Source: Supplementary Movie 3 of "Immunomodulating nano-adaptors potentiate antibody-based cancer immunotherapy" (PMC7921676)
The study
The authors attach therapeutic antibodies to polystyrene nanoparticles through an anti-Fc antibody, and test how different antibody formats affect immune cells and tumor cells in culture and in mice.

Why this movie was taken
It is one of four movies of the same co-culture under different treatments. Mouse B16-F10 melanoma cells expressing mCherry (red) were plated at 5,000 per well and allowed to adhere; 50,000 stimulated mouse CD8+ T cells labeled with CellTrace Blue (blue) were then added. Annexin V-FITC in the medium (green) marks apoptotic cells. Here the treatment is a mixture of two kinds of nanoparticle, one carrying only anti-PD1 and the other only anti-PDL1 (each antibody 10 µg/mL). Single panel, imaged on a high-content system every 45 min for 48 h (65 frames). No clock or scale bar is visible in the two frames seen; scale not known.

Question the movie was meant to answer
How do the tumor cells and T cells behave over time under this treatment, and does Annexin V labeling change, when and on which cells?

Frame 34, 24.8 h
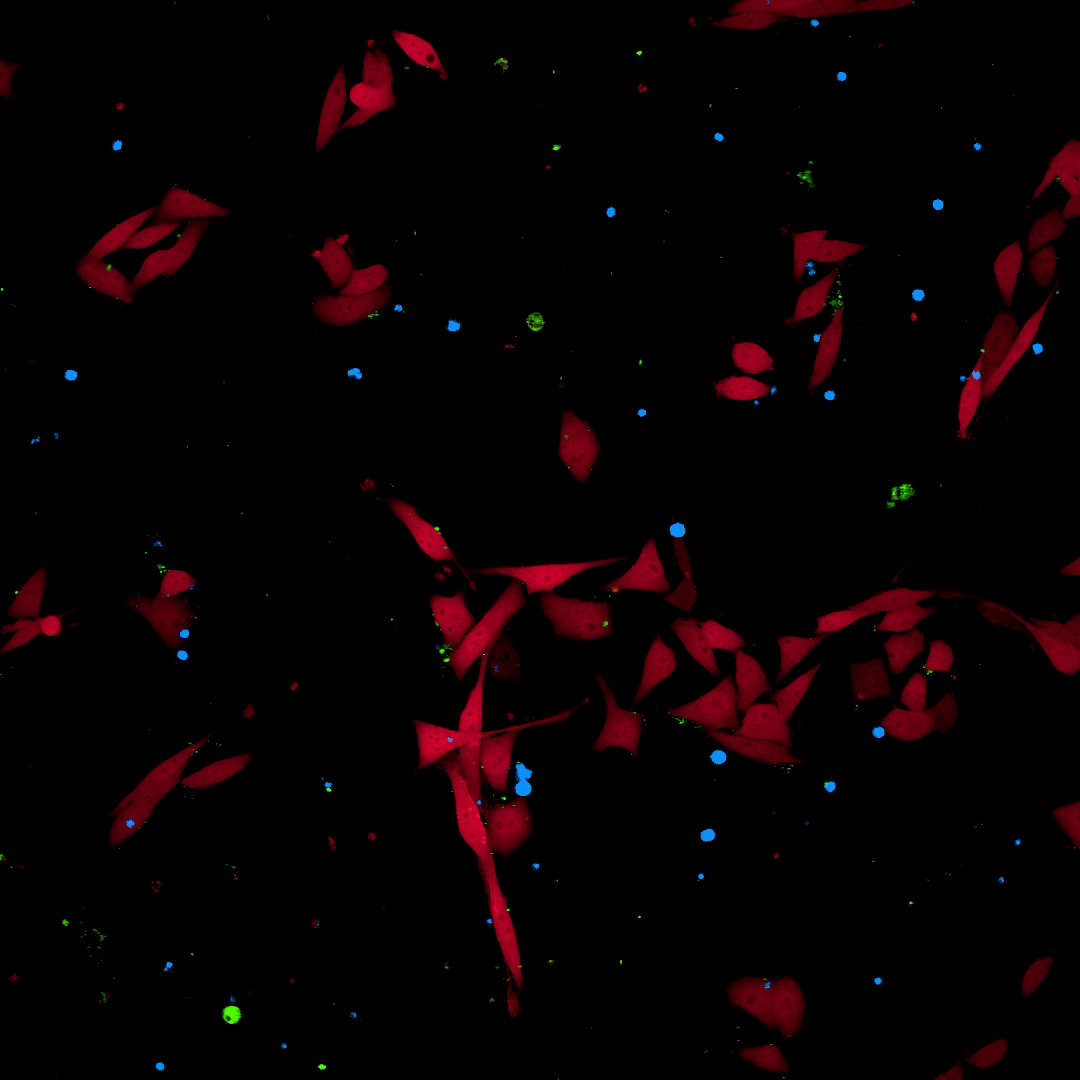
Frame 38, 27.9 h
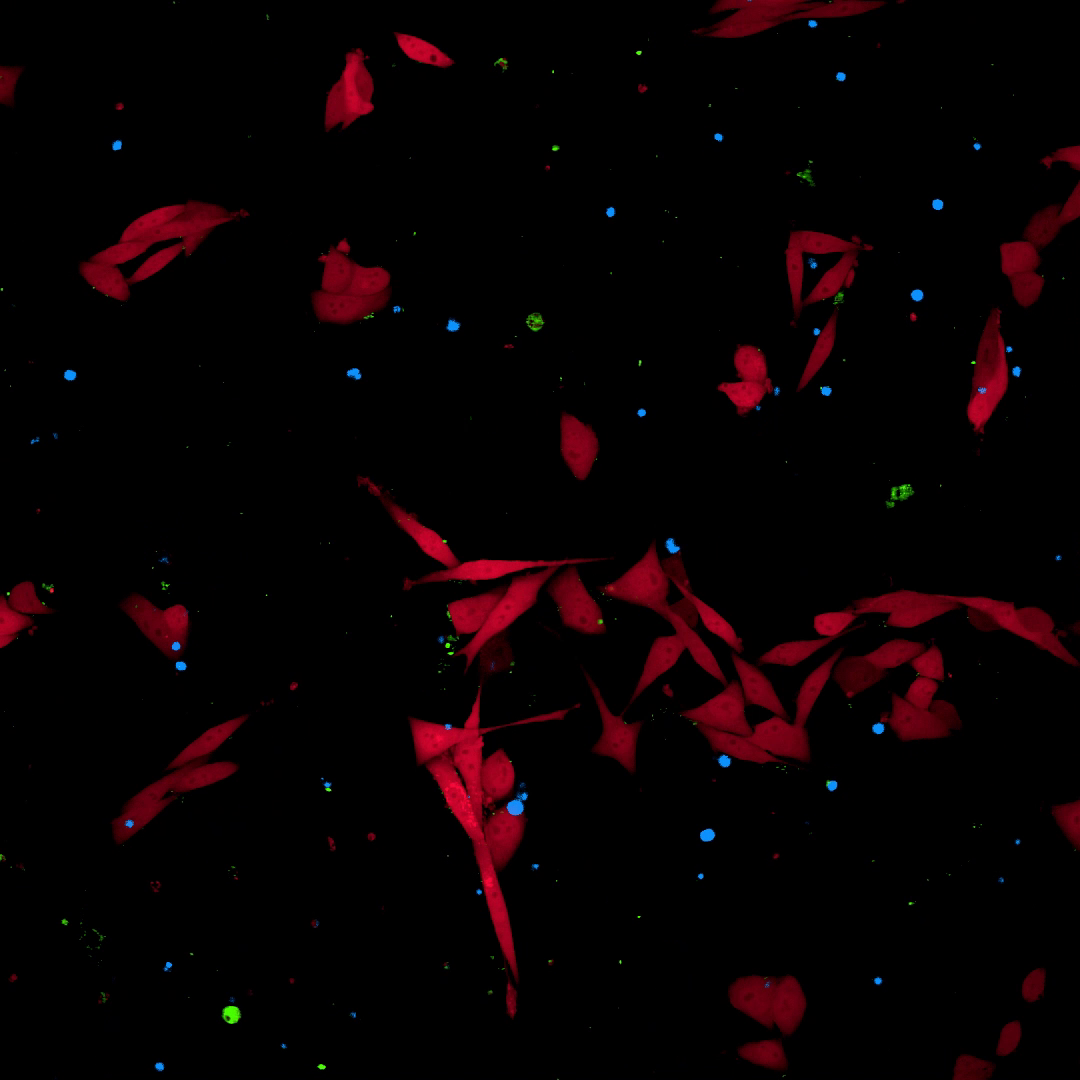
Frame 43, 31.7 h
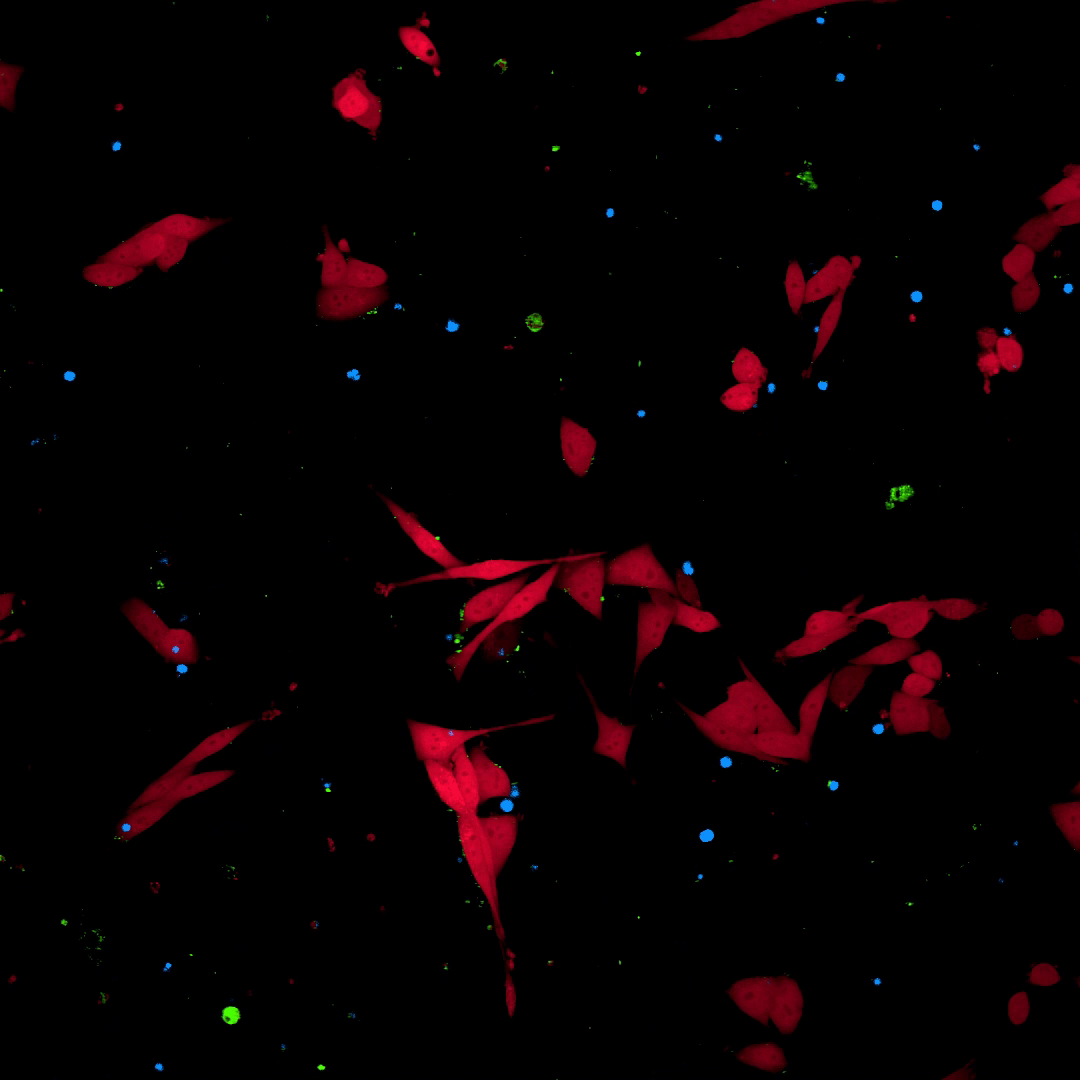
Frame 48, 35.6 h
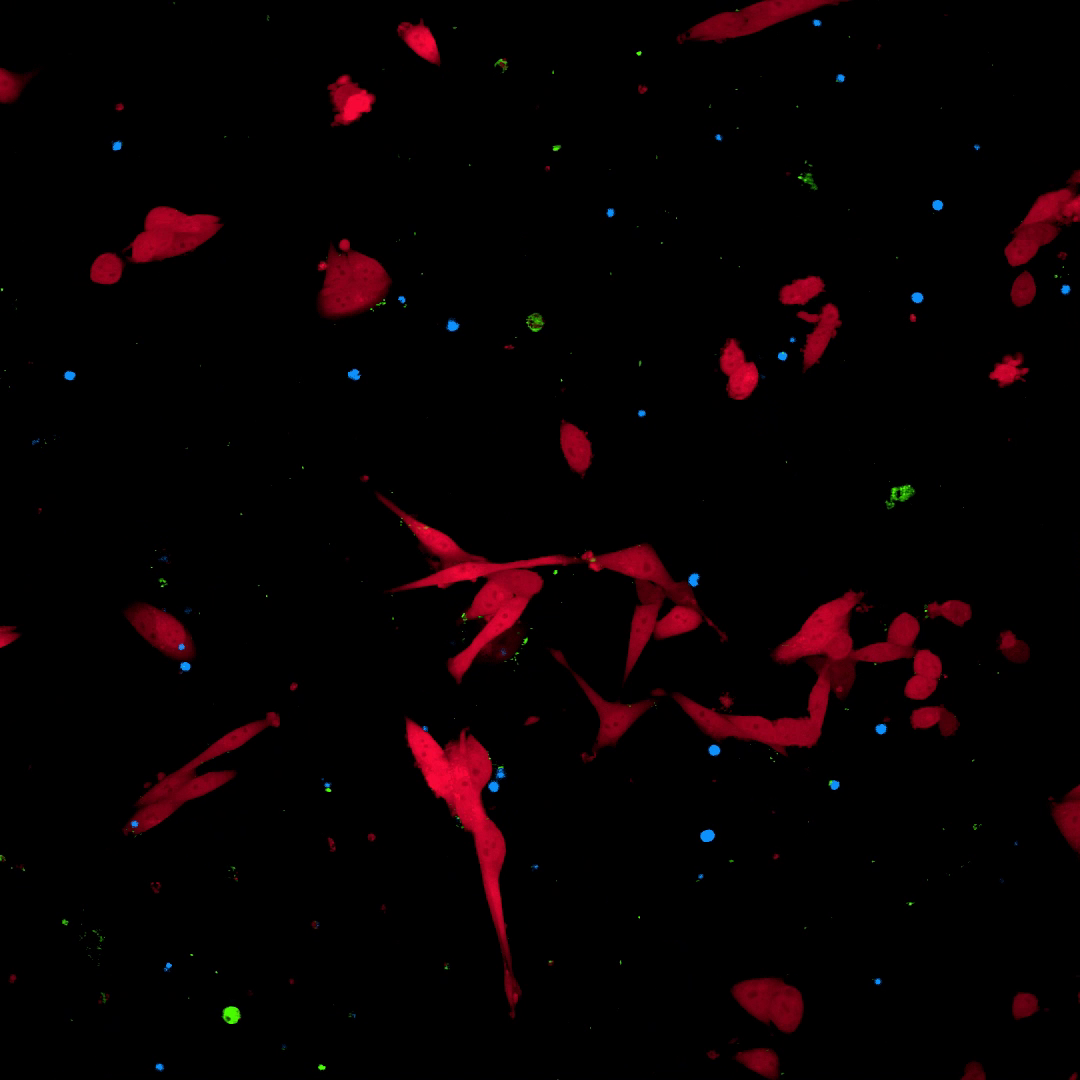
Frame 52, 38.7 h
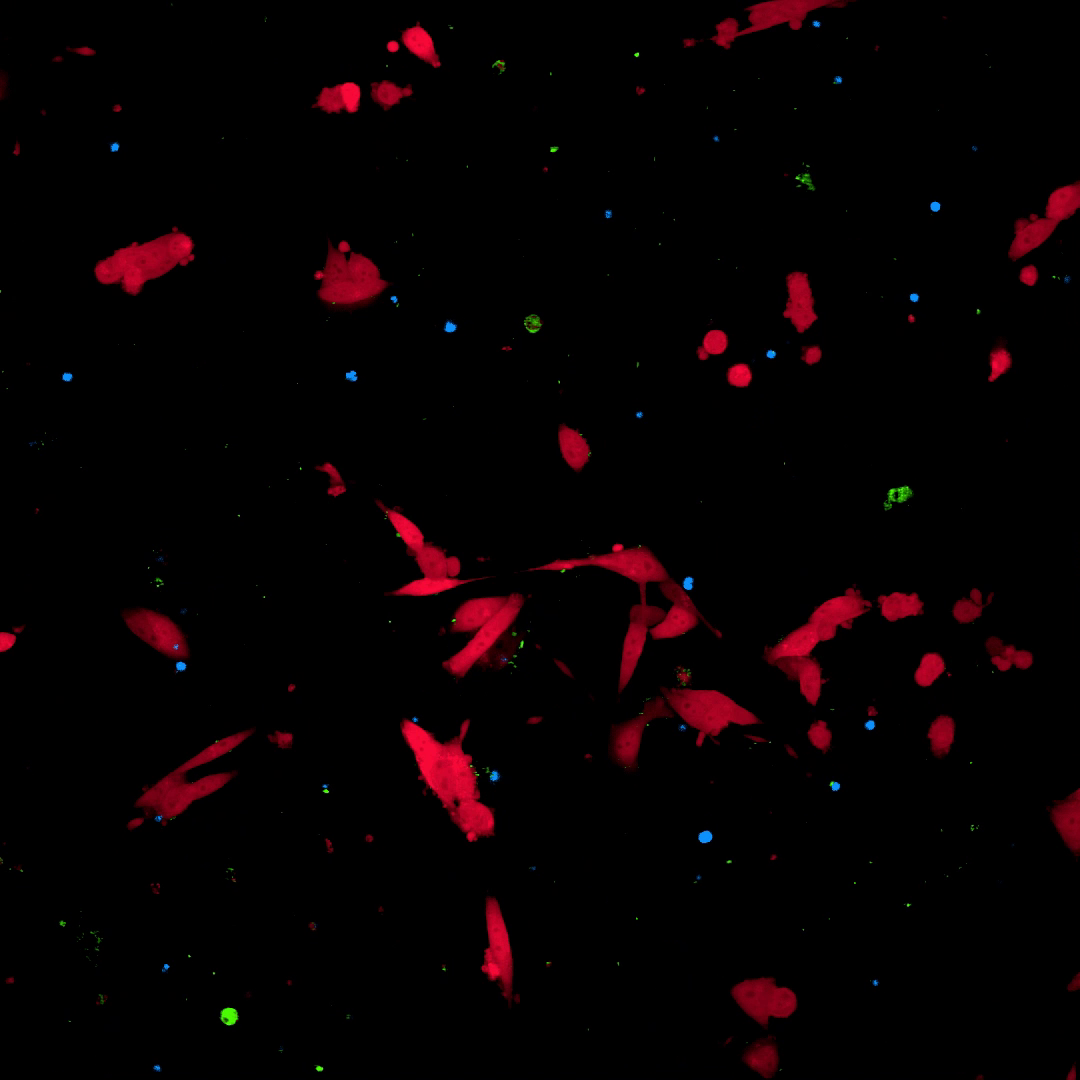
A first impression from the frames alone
Separate tumor groups switch from spreading to contraction and blebbing within the same few hours, after about 28 h without visible injury. Seen: until about 28 h the tumor cells spread, migrate and divide. Between about 28 and 36 h, groups far apart compact, round or become lobed, including upper-left groups with no obvious T-cell partner. Known: T-cell killing through a synapse is local, while secreted IFN-γ or TNF, accumulated particle load or medium depletion act across a well. The two control movies, one field each, keep growing at this age, so plain depletion is a weaker explanation. Inference: a shared or cumulative signal, perhaps cytokine or particle uptake, may set the timing, with local T-cell hits deciding which cells rupture.

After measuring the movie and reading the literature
Melanoma groups shrink together without visible T cells
In the one well filmed with two separate antibody-coated nanoparticles, tumour coverage peaks at about 28 hours and then melanoma groups contract and bleb, including four of fourteen regions that no labelled T cell had touched; the cause is untested.

The cause cannot be tested here: no well has particles without T cells, and each treatment is one field. A published result also counts against my preferred cause: with this mixture, OT-1 killing of OVA tumour cells grows from 5:1 to 10:1 T cells, leaving about 80% and 66% viable (Supp. Fig. 12).

The observation itself holds. Tumour coverage doubles to a peak near 28 h and halves by 48 h. Eleven of fourteen regions, and five of the seven that stay inside the frame, lose a fifth of their area by 36 h; in the two particle-free movies none of ten interior regions does. Frames show elongated cells pulling together, becoming lobed, rounding and blebbing. They brighten as they shrink, so this is compaction before loss, not bleaching. It is clustered, not a sharp switch: one interior group turns at 40 h, one never, and late dips occur in control regions too.

Four of fourteen regions had no labelled T cell within 25 pixels before they contracted, even at a low blue threshold, while the same test finds contacts at neighbouring groups. Contact did not predict onset, although fourteen regions give little power. T cells in this well lie near tumour only 1.2-1.5 times more than chance, against 3-5 times in controls, and move less. Unlabelled T cells remain possible as the dye fades. Contracted cells are Annexin-poor: 0 of 36 objects at about 39 and 43 h, whereas 16 of 18 score positive late in the other particle movie.

The first reader offered a shared signal, cytokine or particle. The cytokine version is weakened: IFN-gamma at 24 h is no higher than with free antibody, where tumours grow (Fig. 3h). The particle version fits the movie contrast and an inferred bead dose of roughly 125 ug/mL, a range at which smaller bare beads kill other cells. Against it stand the T-cell dose dependence above, imNA doing no harm with dendritic cells, mostly surface-bound particles, and missing Annexin. I give direct particle action 0.38, enhanced T-cell killing 0.27, with a faulty well still plausible.

The paper plots the net decline (Fig. 3k) and prints stills (Supp. Fig. 11), calling the apoptosis effect slight and crediting T cells. Delayed death from amino-polystyrene is known (PMC6345847). What is left is a description in one well, and a missing control: these particles on tumour cells alone for 48 h.

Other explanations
1. T-cell killing raised by the mixture (the paper's account), including delayed or additive hits. FOR: Supp. Fig. 12 T-cell dose dependence, Fig. 3k; unlabelled T cells cannot be excluded because the label fades (blue objects 62 to 6). AGAINST: 4 of 14 regions untouched; no contact-onset correlation (n=14, weak); T-cell enrichment at tumour lowest here; Fig. 3g conjugation no higher than control; 0 of 36 Annexin-bright. Probability 0.27.
2. Shared secreted signal (IFN-gamma or TNF). FOR: field-wide window. AGAINST: IFN-gamma at 24 h about 0.5 ug/mL against about 0.6 in free antibody (read off Fig. 3h), where tumours grow. TNF, later secretion and particle sensitisation to cytokine untested. Probability 0.13.
3. Condition of this well or carrier (edge, evaporation, pH, depletion). FOR: one field. AGAINST: the group mean also declines in Fig. 3k; controls pass the turning coverage (0.09) and keep growing. Probability 0.17.
4. Imaging or light artefact. AGAINST: cells brighten while shrinking and bleb; controls on the same stated 45-min schedule do not collapse. Particle-dependent phototoxicity untested. Probability 0.05.

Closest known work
Nearest outside paper opened: PMC6345847 (passages): 58 nm amino-polystyrene, live single-cell timing; in A549 late death markers at about 16-21 h (25 ug/mL) and 8-9 h (100 ug/mL). Same: delayed particle death by time-lapse. Differs: bare smaller beads, no T cells, phosphatidylserine exposed.
PMC7921676 (source, opened): same movie, net decline plotted and attributed to T cells.
PMC5936715 (opened, passages): 50 nm amino-polystyrene, 50 ug/mL, lysosomal death of mouse fibroblasts, early Annexin-positive cells at about 8 h.
PMC8410835 (opened, passages): additive sublethal T-cell hits kill B16F10/OVA; OVA-negative B16F10 survive. Differs: contact- and antigen-dependent.
PMC10305667 and PMC11132087 (search abstracts only, not opened): antibody-targeted toxic cationic nanoparticles; multivalent anti-PD-L1 nanocage lowering PD-L1.
Left as new: only the description, in one well, of Annexin-poor contraction reaching tumour groups without labelled T-cell contact.

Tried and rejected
Solidity and perimeter/area did not mark blebbing because merging groups dominate. Regional area by 48 h is not specific: 10 of 18 control regions also cross 80%, so I use onset by 36 h and interior regions. Per-cell tracking was not done; regions are groups, and region 30 merges island and chain. Movie 4 has about 39 distinct frames of 99 and another display scale, so its absolute values are not compared. Region 58's contact value rests on few red pixels. Fewer red objects here carry green puncta (11 of 36) than in IgG (45 of 62) at frame 52, so puncta do not mark the contraction. Searches on IFN-gamma bystander killing and PD-L1 crosslinking found no close match. After checking Supp. Fig. 12 I lowered the direct-particle reading from 0.5 to 0.38.

